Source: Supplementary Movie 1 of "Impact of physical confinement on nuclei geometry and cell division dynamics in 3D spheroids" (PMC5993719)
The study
The authors grow multicellular tumour spheroids from HCT116 human colorectal cancer cells, either freely in suspension or confined in 1% low-melting-point agarose, and use 3D light-sheet fluorescence microscopy to measure nuclear shape and orientation, the orientation of cell division and the timing of mitotic steps.

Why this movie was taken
It shows the live recordings used to find and follow mitotic cells. The spheroid was grown in suspension (unconfined). All cells express histone H2B-mCherry, which labels chromatin (greyscale; condensed chromatin is brighter). Single panel: each frame is a maximum projection of a light-sheet stack of 130 planes (the methods give a 1 µm step), so cells at different depths overlap. The printed clock (h:min:s) runs from 00:00:00 to 02:11:58 over 38 frames, about 3.6 min apart (the methods say every 4 min). White arrows were added by the authors to mark cells of interest. Scale bar 100 µm.

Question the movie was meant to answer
Can individual nuclei be followed over time in a live, thick spheroid, and which cells, if any, divide, when and where?

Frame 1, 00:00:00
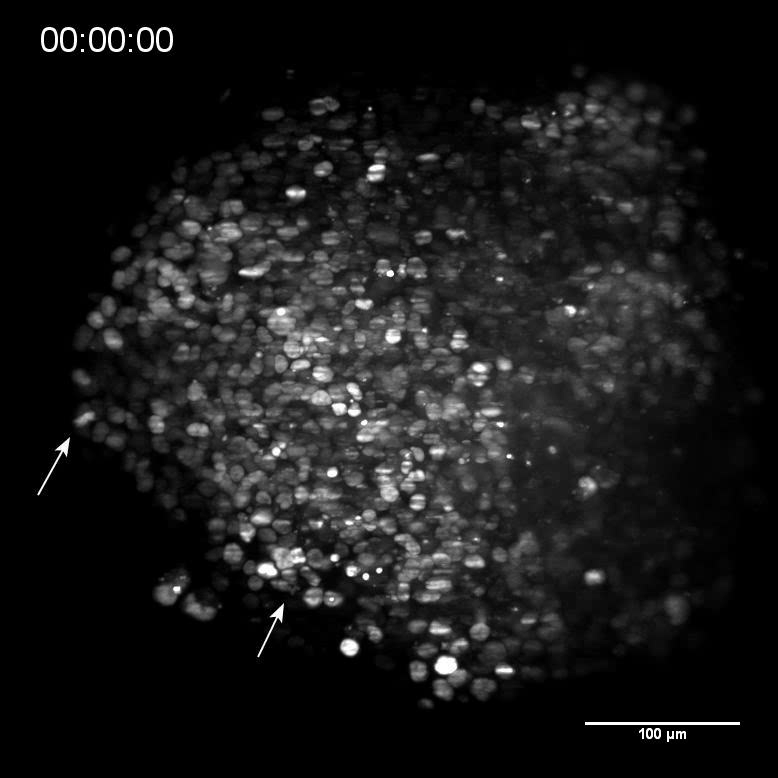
This is a ball of HCT116 colorectal cancer cells about 400 µm across, held together by cell-cell adhesion and growing without outside confinement. H2B-mCherry is built into nucleosomes, so it shows chromatin and leaves cytoplasm and membranes dark. An interphase cell spreads its chromatin through a smooth oval nucleus. To divide, it condenses the chromatin, lines the chromosomes up on the spindle as a plate, then pulls them into two sets, usually within about an hour in cultured human cells. In spheroids of this size, proliferation generally concentrates near the surface, where oxygen and nutrients arrive. The recording tests whether single nuclei can be followed well enough to time and locate these steps.

Most cells now look to be in interphase, with packed round-to-oval nuclei roughly 10–13 µm long. At the rim, one arrowed cell holds its chromatin in a short, bright bar, possibly a metaphase plate seen edge-on; the other arrow points to dimmer, uneven chromatin whose stage I cannot assign. The tiny, intensely bright spheres are probably pyknotic nuclei or apoptotic fragments, since dying cells also compact their chromatin. Light-sheet striping can split a nucleus into false paired bands, and the dim far side probably reflects light lost in tissue, so only the coming frames can confirm division.

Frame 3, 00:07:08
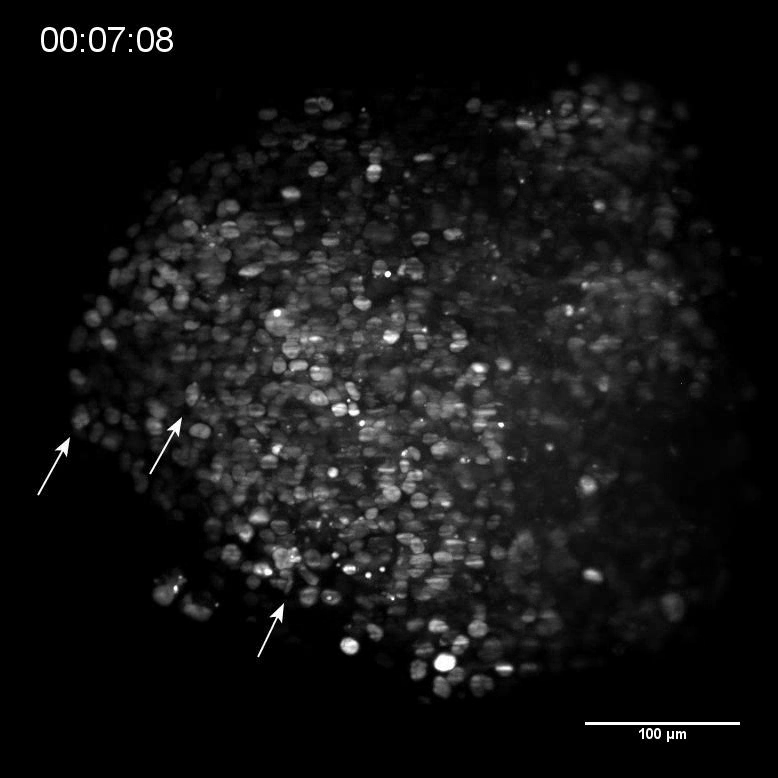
The arrowed rim cell has probably left metaphase. Its chromatin held the short, bright bar through 03:34, but by 07:08 it is a broader, dimmer, uneven patch. Such an abrupt change after a steady plate fits anaphase onset, when separase cuts cohesin and sister chromatids separate within minutes. I cannot clearly resolve two sets, so a plate turning toward face-on remains possible; two nuclei moving apart would settle it.

The lower arrowed cell now seems to hold a thin, oblique strip of chromatin, perhaps a plate seen edge-on, though overlapping nuclei make this uncertain. A newly arrowed cell, a little inside the rim, has an upright, tapered chromatin mass. It may be entering or progressing through mitosis, but shape alone cannot fix its stage.

Most neighbouring nuclei keep their shape and arrangement, so they can be followed over this interval. Several tiny, bright spheres also persist without forming plates, which supports dying-cell chromatin over mitosis.

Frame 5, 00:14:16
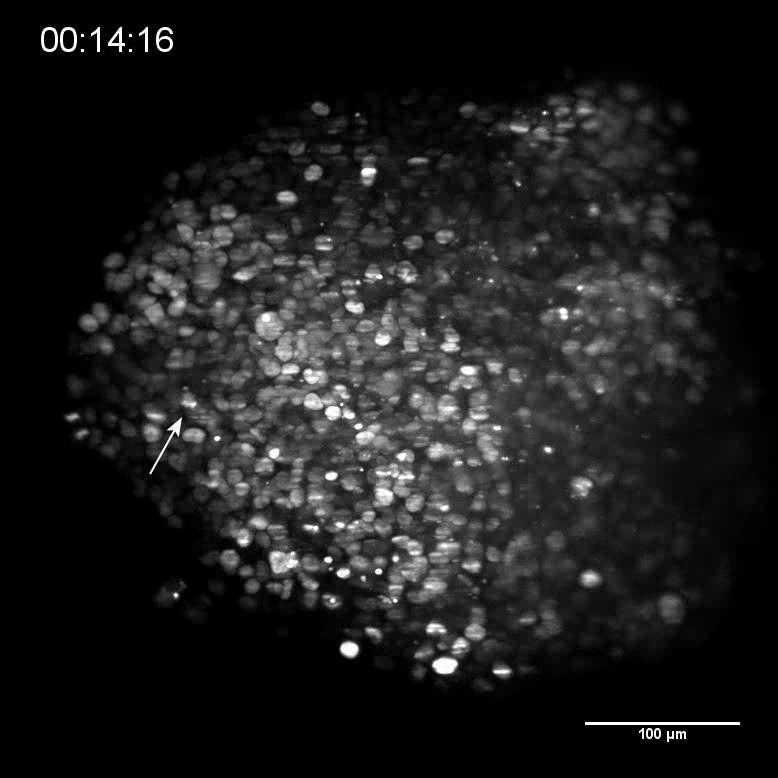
The rim cell has completed sister-chromatid separation: by 10:42 its chromatin forms two compact bars about 11 µm apart, and by 14:16 they lie about 12 µm apart. This confirms anaphase and rules out the earlier alternative of a plate merely turning face-on. Most separation happened within one sampling interval, then slowed, as expected when kinetochore microtubules shorten and the spindle elongates. The bars are still dense, so the chromatin has not yet decondensed; cytokinesis is invisible with H2B.

The lower formerly arrowed cell is still before anaphase. Its chromatin sharpens from an oblique strip into one upright bar about 12 µm long by 14:16, probably a metaphase plate seen edge-on; the second strip beside it belongs to a neighbouring nucleus crossed by a stripe.

The cell arrowed a little inside the rim loses its smooth outline. Its upright mass turns clumpy by 10:42 and is a compact patch with a separate spot at 14:16. Chromosomes condensing and coming free of the nuclear outline in early mitosis would do this, although fragmentation in a dying cell could look similar. Nuclei brighten across the spheroid at 14:16, so brightness alone does not show condensation here.

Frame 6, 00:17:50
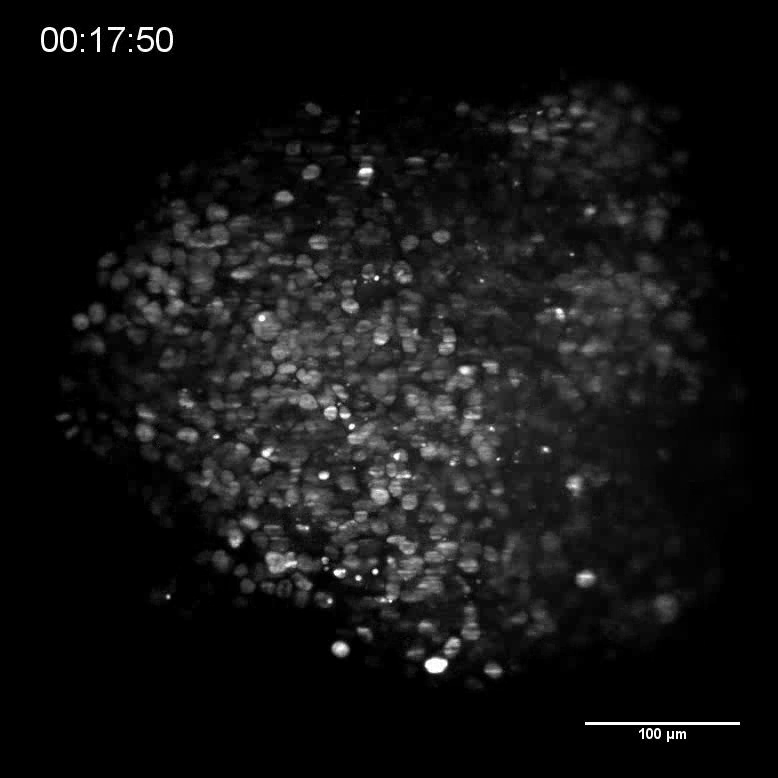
A second cell now begins to separate its chromatids. In the lower, formerly arrowed cell, the upright plate seen at 14:16 has opened into a small ring with two sides about 6 µm apart. A single plate that opens this way within one interval is probably entering anaphase, the sister sets parting after cohesin is cut; a plate tilting toward face-on is the alternative, and wider separation would settle it.

The dividing rim cell appears to be in late anaphase or telophase, with the fast phase of chromosome movement over. Its two chromatin sets remain compact, roughly parallel bars about 12 µm apart, no farther than at 14:16. A plateau is expected once the chromosomes reach the poles and spindle elongation slows. The bars are dimmer, but so are nuclei throughout the spheroid, so this does not show decondensation.

The cell just inside the rim has a broken, clumpy chromatin patch with separate spots. Unaligned prometaphase chromosomes would look like this, and the spots lie within one cell-sized area; apoptotic fragmentation is not excluded.

Elsewhere, most nuclei shift together by about 4 µm and keep their neighbours. This is probably whole-spheroid drift rather than cell migration, and individual nuclei remain trackable.

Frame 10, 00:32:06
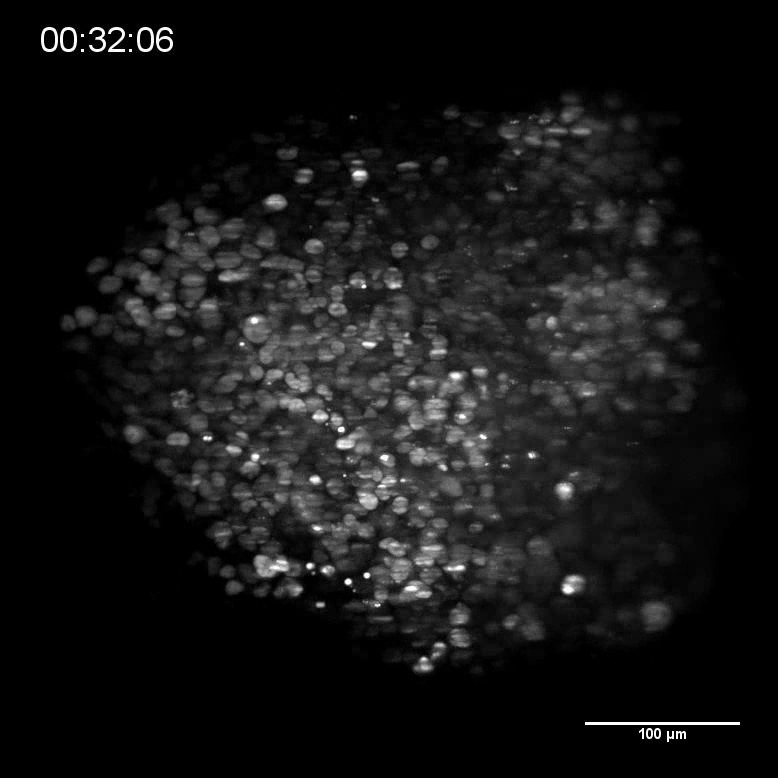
The lower, formerly arrowed cell completes chromatid separation. Its opened ring resolves by 21:24 into two thin, parallel bars about 12 µm apart, and they keep roughly that spacing at 24:58. The bars lie across the striping and dark space separates them, so this is anaphase with the sets near the poles. They broaden at 28:32 and then merge in the projection with a bright neighbour, so nuclear re-formation is not seen.

The cell just inside the rim reorganises its condensed chromatin. Bright clumps with separate spots become, by 28:32, a beaded ring about 13 µm across that persists at 32:06. In human cells, chromosomes commonly arrange as a ring or rosette around the young spindle in prometaphase (PMC5832872), so this cell is probably in mitosis rather than dying.

The first rim cell's paired chromatin fades after 17:50, probably because it leaves the imaged volume, so its telophase is lost. Landmark nuclei shift together by about 4–10 µm, most at the lower margin, which suggests some rotation as well as drift. A very bright lower-margin nucleus shrinks and dims abruptly between 28:32 and 32:06 without breaking up, which passage out of the volume also explains better than death.

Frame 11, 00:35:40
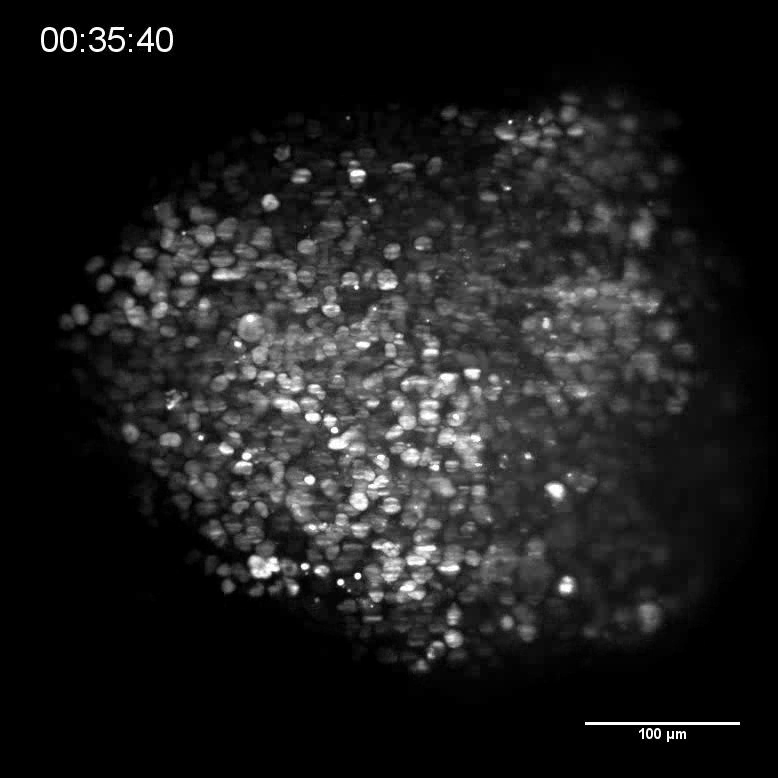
The cell inside the rim is gathering its chromosomes. The beaded ring seen at 32:06 has collapsed into a short oblique bar with spots beside it, and the area of bright chromatin falls by more than half. Motor- and microtubule-driven congression of chromosomes to the spindle equator would produce this, with the remaining spots as late chromosomes; a ring turning edge-on would contribute the same narrowing. A dying nucleus would be less likely to pass from ring to bar.

Deep in the lower part, another cell's chromatin still forms one short bar, moving about 4 µm with its neighbours. It lies along the striping, and an interphase nucleus cut by a stripe would look equally stable, so metaphase is not established there.

Nuclei across much of the lower and central spheroid brighten together while keeping their shapes. Condensation would not be synchronised like this, so changing illumination or light penetration is the likelier cause.

Landmark nuclei shift mostly 3–5 µm in the same direction, less near the upper edge, supporting slight rotation as well as drift. The compact spheres along the lower margin travel with the tissue, still dense and rounded, as expected for dead-cell chromatin lodged in or attached to it.

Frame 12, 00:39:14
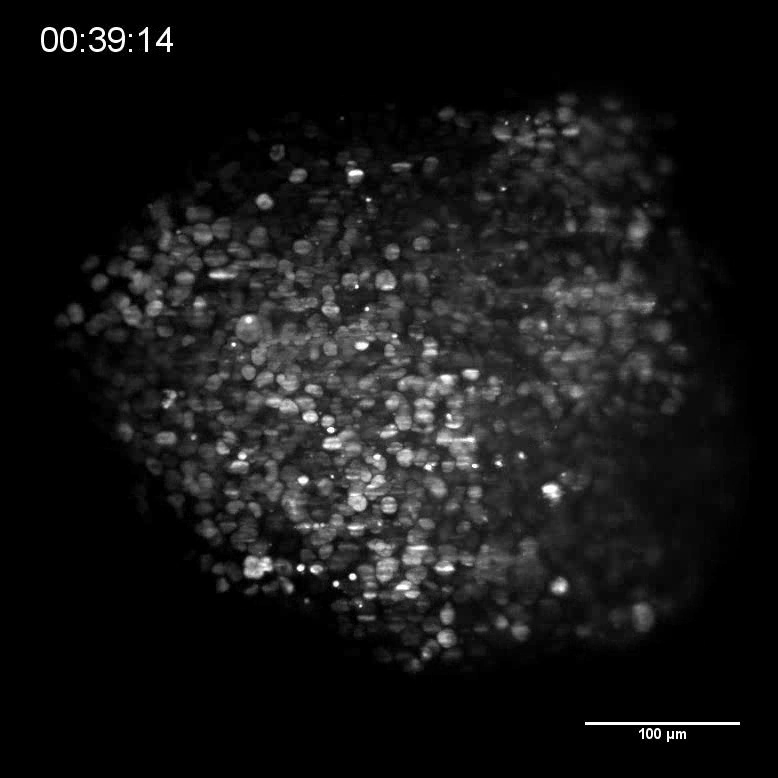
The cell inside the rim holds its chromosomes in an oblique bar about 14 µm long and 6 µm wide, with one spot still off its side. It is probably in late prometaphase: most chromosomes have reached the spindle equator and a few have not, which would keep the spindle checkpoint active and hold back anaphase.

The bar-like chromatin masses in the lower part remain single, so none shows anaphase. One cell near the middle changes from an oblique bright mass to two thin parallel bands about 4 µm apart. The bands follow the striping direction, so widening must come next to support early separation. A nearby streak, about 25 µm long, crosses more than one nucleus, too long for a likely single plate.

Nuclei that brightened together at 35:40 now dim together without changing shape, strengthening the view that light delivery changed rather than chromatin compaction.

Two bright nuclei close together in the projection move differently, one about 4 µm and the other almost not at all. They probably lie at different depths in a slowly rolling spheroid, though local cell movement is possible. A swollen round body about 17 µm wide keeps its compact bright spot. It may be a dying or abnormal cell, but shows no mitotic progression.

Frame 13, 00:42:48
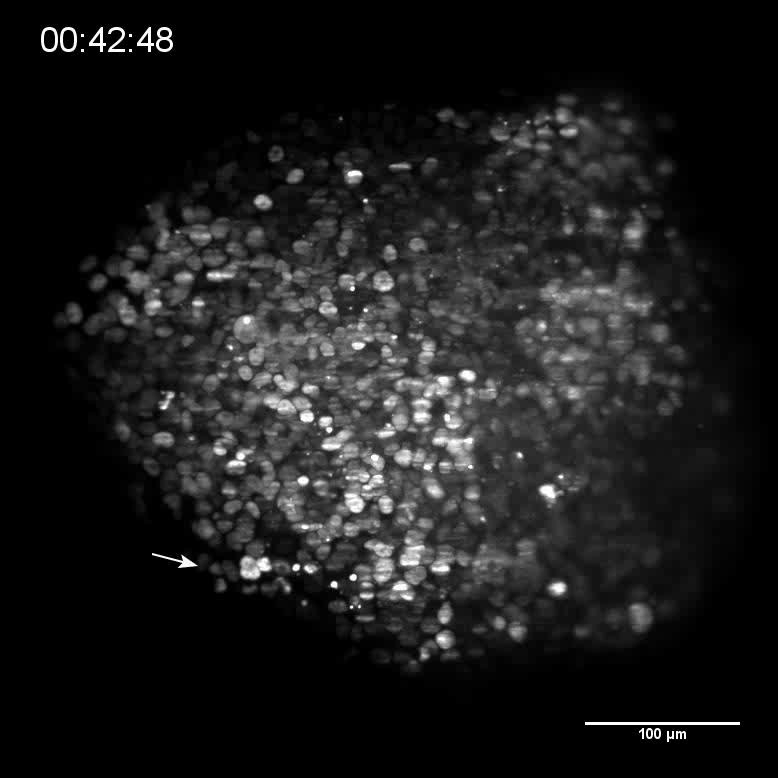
The cell inside the rim keeps its condensed chromatin in an oblique, slightly bent bar about 15 µm long, with small spots still beside it. The bar is no shorter or tighter than at 39:14, so alignment is probably unfinished and the cell stays in late prometaphase.

Near the new arrow at the lower rim, no mitotic step is recognisable. The nuclei just beyond its tip are dim ovals. A very bright, lobed chromatin mass lies deeper in, with a smaller neighbour. It keeps its lobes and moves only 1–3 µm, so it is probably one lobed nucleus or several clustered ones rather than separating chromatids.

The mid-spheroid cell with two thin bands at 39:14 now has a single oblique mass again. Separated chromatids would not rejoin, so the suggested early anaphase was probably a striping effect. The long streak also breaks up over several nuclei, consistent with striping.

Lower nuclei brighten together again while keeping their shapes, so uneven illumination remains likelier than synchronous condensation. Displacements are now small, mostly under 3 µm, so neighbours remain trackable.

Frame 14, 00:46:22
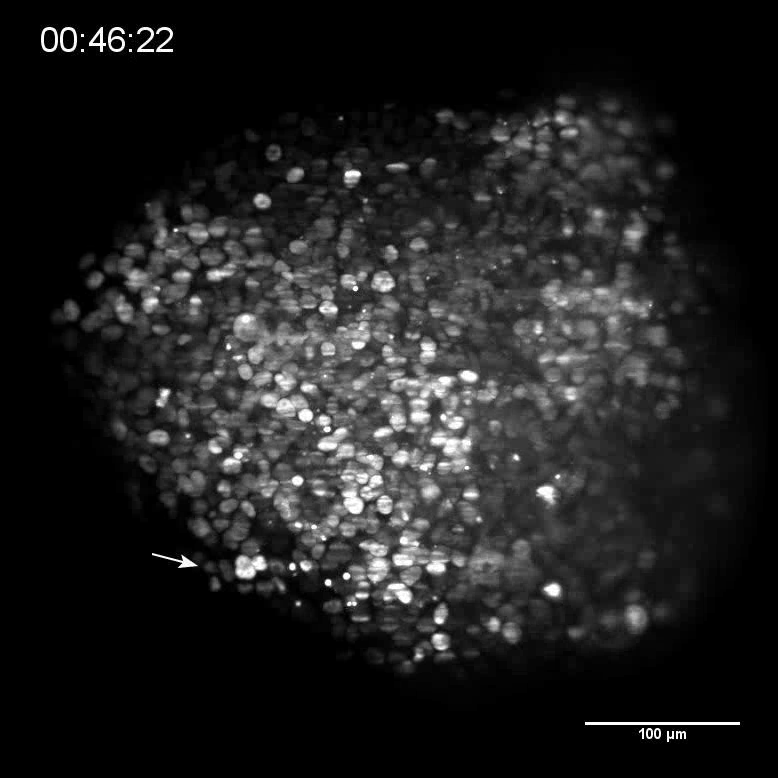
The cell inside the rim has probably almost finished aligning its chromosomes. The spots beside its bar are no longer separate and the bar is straighter, about 14 µm by 5–6 µm, as when the last chromosomes join the plate. It is still one mass, so anaphase has not begun.

At the arrowed lower rim, the nuclei just beyond the tip remain dim, smooth ovals, so I cannot assign them a mitotic stage. The lobed, very bright chromatin mass deeper in keeps its shape, which gives no support for a division under way there.

In the lower central region, one cell's oblong nucleus becomes rounder and more diffuse. It could be tilting in the projection or losing sharpness; without paired chromatin sets I cannot call this mitotic exit. Several tiny bright bodies become clearer nearby, more likely existing dead-cell fragments coming into better view than new deaths, since I see no nucleus breaking up.

Lower and left-rim nuclei shift together by about 3–5 µm, while many middle and upper nuclei move 1 µm or less. This graded motion supports slow rotation over collective migration, and neighbours remain trackable.

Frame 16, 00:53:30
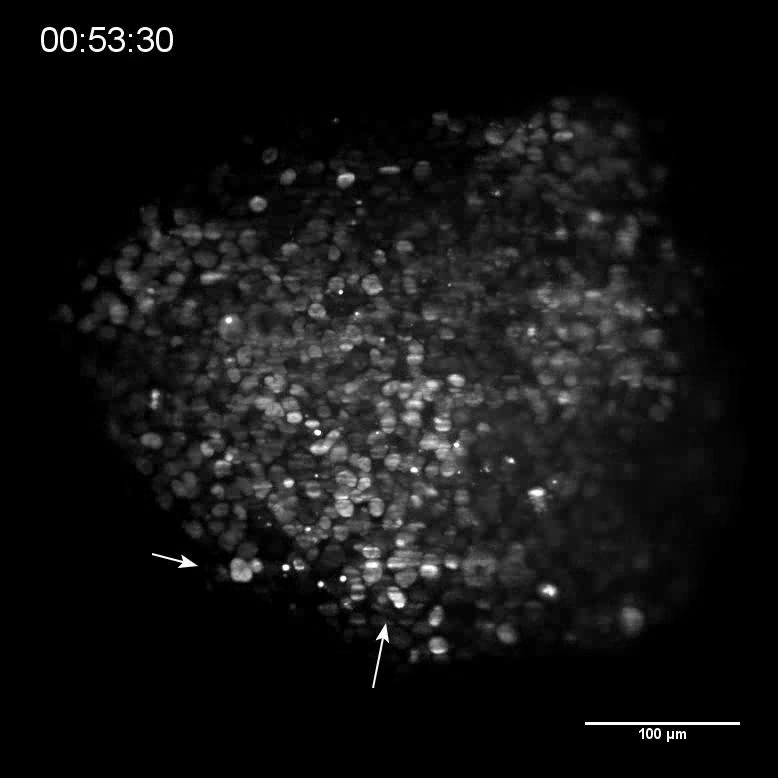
The cell inside the left rim has reached a clear metaphase. Its bar turns upright and narrows from about 6 to 4 µm by 53:30, at 12–13 µm long, as expected of a tight plate seen edge-on. It lies across the striping, so stripes cannot easily fake it. The turn could be the spindle rotating in the cell or the spheroid carrying it round.

The whole spheroid also rotates. Nuclei near the middle are carried about 5–8 µm sideways, against about 3–5 µm at the upper and lower margins, while neighbours keep their order. Cells on the face of a rolling ball would show this pattern.

Beyond the new arrow at the lower margin, an elongated, bright chromatin mass looks two-lobed, but its lobes do not move apart, so anaphase is unsupported. At the older arrow, the dim nuclei almost disappear, probably through dimming and rotation rather than death.

On the dim side, one very bright, irregular chromatin mass becomes a short bar above a speckled patch. Fragmentation, rotation or a plate with unaligned chromosomes could each explain it. Nuclei dim throughout by 53:30, so fading does not show decondensation.

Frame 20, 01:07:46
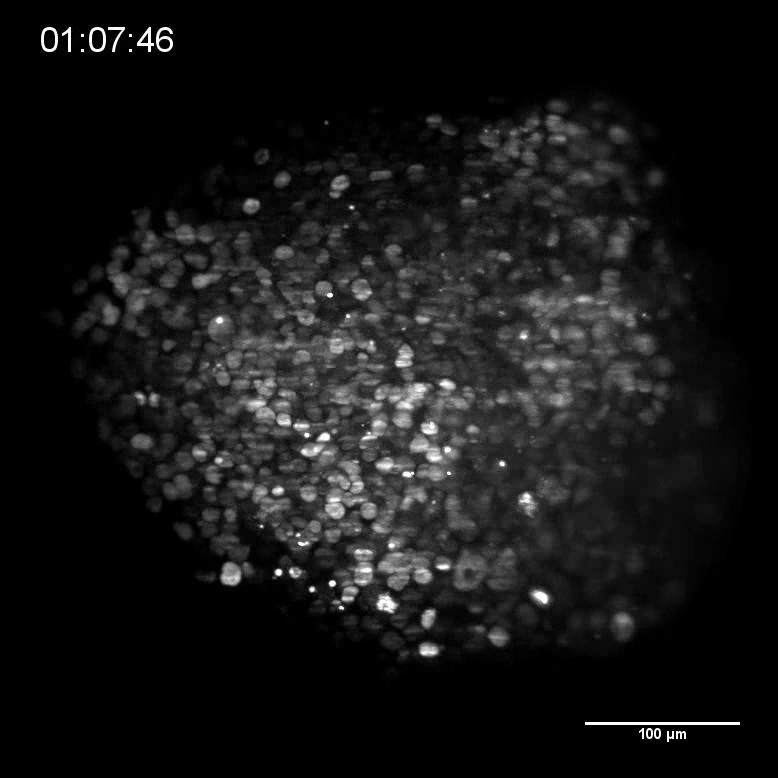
The cell inside the left rim, which had held an upright plate, goes through anaphase. Its plate opens into a square ring at 00:57:04, and from 01:00:38 two separate sets lie about 9–10 µm apart. They part along the striping direction, so stripes cannot easily fake the gap. Separation again takes one or two sampling intervals. From the first clumping of its chromatin at 10:42–17:50, this cell needed roughly 40–45 min to reach anaphase, much of it spent gathering chromosomes onto the plate.

The arrowed cell at the lower margin is probably entering mitosis. Its elongated chromatin turns beaded at 00:57:04, grainy at 01:00:38 and, by 01:04:12, becomes one compact rosette about 14 µm across with short projections, still there at 01:07:46. Condensed chromosomes with arms pointing outward would look like this in prometaphase. Apoptotic fragmentation can also make bright grains, but they would tend to be separate, round and unequal.

On the dim side, the speckled mass becomes similarly granular; its stage stays unclear, since light is poor there. Nearby, an oblique bright bar persists unseparated, so a plate is possible but unproven.

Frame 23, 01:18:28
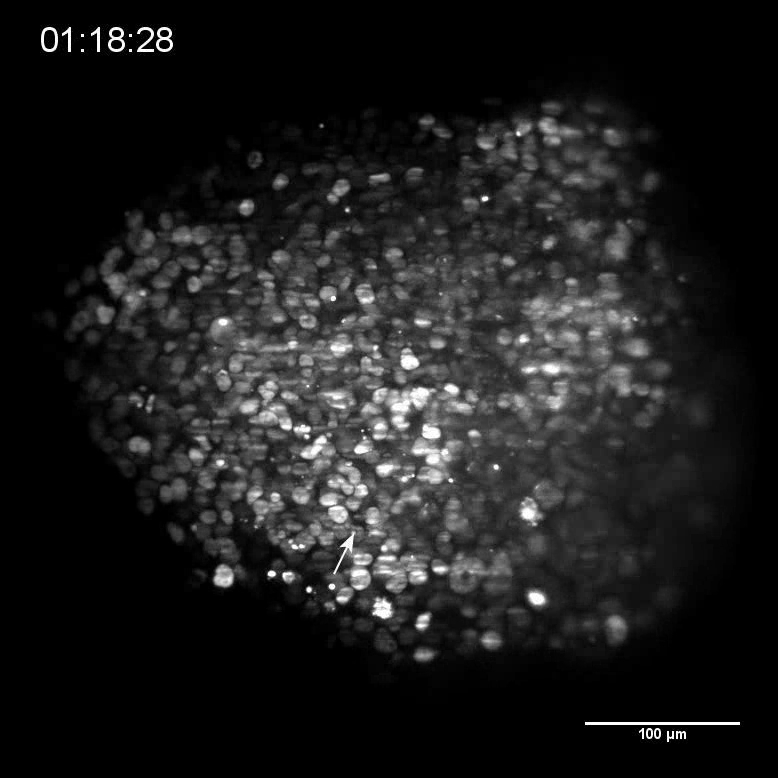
The cell inside the left rim has reached late anaphase or telophase. Its two chromatin sets stay about 9 µm apart through 01:18:28 with no second burst of separation, as expected once chromosomes near the poles. One set bends and broadens while the other stays a narrow bar. Both grow fainter while nuclei elsewhere brighten, which could mark early decondensation; I see no rounded daughter nuclei yet.

The lower-margin cell keeps its chromatin in one rosette, about 15 by 12 µm, with short projections and no plate or paired sets. It is probably still in prometaphase. The grains stay together and do not scatter into spheres, which weakens apoptosis. A dark line across it follows the striping and is not a gap between chromatid sets.

On the dim side, the oblique bar has become a broader oval without separating. A plate tilting toward face-on could do this, but so could a condensed dying nucleus.

Near the new arrow, the nuclei show no clear mitotic stage. Mid-spheroid, a tapered, banded chromatin mass becomes more compact by 01:14:54; its neighbours brighten too, so condensation is unproven. Margin nuclei shift about 2–5 µm one way while some central ones move slightly the other, consistent with irregular rotation.

